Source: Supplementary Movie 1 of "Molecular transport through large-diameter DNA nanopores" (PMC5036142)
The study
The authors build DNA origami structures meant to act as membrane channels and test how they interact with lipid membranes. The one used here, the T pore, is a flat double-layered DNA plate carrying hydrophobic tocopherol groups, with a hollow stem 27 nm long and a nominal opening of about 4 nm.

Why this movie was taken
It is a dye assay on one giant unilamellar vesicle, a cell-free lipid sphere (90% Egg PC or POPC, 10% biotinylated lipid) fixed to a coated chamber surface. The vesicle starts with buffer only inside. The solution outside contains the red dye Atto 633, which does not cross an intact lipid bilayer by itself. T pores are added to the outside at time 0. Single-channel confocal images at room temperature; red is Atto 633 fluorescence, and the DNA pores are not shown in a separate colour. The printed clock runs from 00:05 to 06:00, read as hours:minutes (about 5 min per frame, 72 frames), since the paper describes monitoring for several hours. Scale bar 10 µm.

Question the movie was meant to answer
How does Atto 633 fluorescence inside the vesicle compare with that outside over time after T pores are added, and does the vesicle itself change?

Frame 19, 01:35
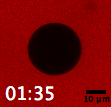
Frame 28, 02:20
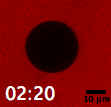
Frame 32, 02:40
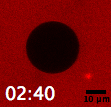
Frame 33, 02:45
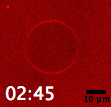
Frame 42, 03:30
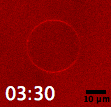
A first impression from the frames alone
The barrier to Atto 633 fails all at once after about 160 min of near-silence, without loss of the vesicle. Seen: the lumen is dark at 02:40, evenly filled at 02:45 (about 92% of bath in the earlier notes) and about 99% at 02:50, with the round outline preserved. Independent single insertions should give gradually steepening filling. A long lag followed by filling in one interval implies hundreds of narrow paths opening together, one larger transient lipid hole, or delivery of many pores at once. Exclusion of the bulkier dye in the companion recording favours narrow paths but cannot exclude a brief hole.

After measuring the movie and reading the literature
Vesicle fills at once, then may reseal
In the one vesicle that could be tested, small dye filled the interior within one five-minute step, the signal from a large sugar polymer that should not fit the DNA pores rose slightly at the same step, and the interior later dimmed as if sealed again, which suggests, but does not prove, a temporary membrane hole.

The observation holds. This vesicle excludes Atto 633 for 160 min, apart from a slow creep, then goes from 11% to 93% of bath brightness in one interval and to 100% in the next, outline intact, bath steady. The paper plots the event and reads it as many T pores inserting together, arguing that exclusion of a 500-kDa dextran rules out larger holes. Most of the reader's menu of causes is therefore in print.

What decisive tests would need is missing: a bleed-through control, dextran purity, a second dye added afterwards, and faster imaging. What follows concerns one vesicle.

The dextran movie is not clean exclusion. In the frame where Atto enters, the dextran channel inside rises 2.7-fold, from 3.4% to 9.2% of bath, with unchanged display range and no rise in the bath. From the next frame a raised display floor clips most of the lumen to black. A count model applied to the surviving pixels puts the lumen at about 11-13% afterwards; no entry fits far worse in 13 of 13 low-clip frames. An alternative scaling from bath noise disagreed, so the single unclipped frame 33 is the firmest evidence. Radius drops 2.7% in that frame. I infer, without proof, that some dextran entered; the proportion suits one wide opening better than 4 nm channels.

Later, the Atto lumen falls to 85% of bath over three hours while the bath stays flat. If this is bleaching of trapped dye, exchange is then at least 200 times slower than during the event, which suggests resealing. Counts speak against generalising: in Movie 5, 0 of 3 vesicles fall below bath level, and the one that filled abruptly stays level for hours, as open pores predict. The published trace of this same vesicle also stays near 0.95.

I favour a transient wide opening followed by resealing in this vesicle (0.5). Concerted insertion remains a serious rival (0.3). Bleed-through of Atto into the fluorescein channel could mimic the step; most fits exceed its prediction, but with the highest noise factor the last frames match it. Small fluorescent contaminants could pass narrow pores.

Nearest known work reports one-frame filling through a larger DNA pore with 500-kDa dextran excluded; pores that open and close are known in electroporated vesicles. What is new is narrow: a same-frame dextran-channel rise and later loss of exchange in one vesicle. The raw two-channel files would test it directly.

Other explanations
1. Concerted insertion of many T pores (the authors' view), about 0.3, including cases where rival 2 or 3 explains the dextran channel. For: Fig. 3f area correlation; the abrupt Movie 5 vesicle stays level at bath for hours, as open pores predict. Against: the dextran step; open pores would pin the lumen at bath level, but it falls to 0.854, so most would have to close or leave. About one remaining pore is allowed (k up to about 2e-5 /s).
2. Atto 633 bleed-through causes the dextran-channel step, about 0.2. For: same frame; lumen drifts down with Atto; late frames match it at noise 1.2. Against: 13 of 13 low-clip frames fit a higher lumen than predicted (dLL 8.5-30 at noise 1.09; 3.5-16.5 at 1.2); 1 Atto-bright object (frame 32) is dark in the fluorescein channel, though it may only exclude dextran. Would leave resealing standing.
3. Free fluorescein or short dextran passing 4 nm pores, about 0.15. Against: signal goes on rising after frame 33 (5.5 to about 6.4-7.8) when Atto is already nearly level. Untested.
4. Focus or optical change, under 0.1: bath flat, lumen rise uniform; could explain the radius step, and perhaps part of the later fall.
5. Delivery by an aggregate: bright bodies near the vesicle in frames 32-34; similar later ones do nothing. A possible trigger for any of these.
Rivals overlap.

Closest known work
PMC6906287 (nearest; opened at passages): 9 nm DNA pore, giant vesicles, 36 one-frame (10 min) fillings with intact membranes; 500-kDa dextran reported excluded. Same one-step filling; opposite dextran result; no resealing in the passages read. PMC8188222 (opened at passages): after electric pulses some vesicles admit dye and then exclude later-added Atto-647, so pores that close are known; different trigger. PMC5036142 (source, opened): same event read as concerted channels. PMC12415194 (title and abstract opening only): transient poration by peptides. Left as new: a same-frame dextran-channel rise and later loss of exchange in 1 vesicle with DNA pores.

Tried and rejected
Rim amplitude before the event is unconstrained. Setting the post-event Movie 2 scale from bath noise gave a floor near 4 raw, against about 10 from an assumed constant bath; on the first scale the dextran signal would fall back after frame 33. I replaced both with the lumen count fit, whose implied bath (57-59 raw) matches the pre-event bath of about 60, but the conflict stands as a caution. That fit fails under heavy clipping; the values just after the event (frames 34-39: 7.3-9.5 by noise factor) are least certain. The blob search mostly caught the printed clock; only the frame-32 object is used. Movies 3/4 cannot test dextran loss: lumen saturated, although its saturated fraction falls from 1.00 to 0.74 as Atto enters (bleaching or leak, not separable). Movie 2 frames 16-17 have identical statistics, probably one repeated image.

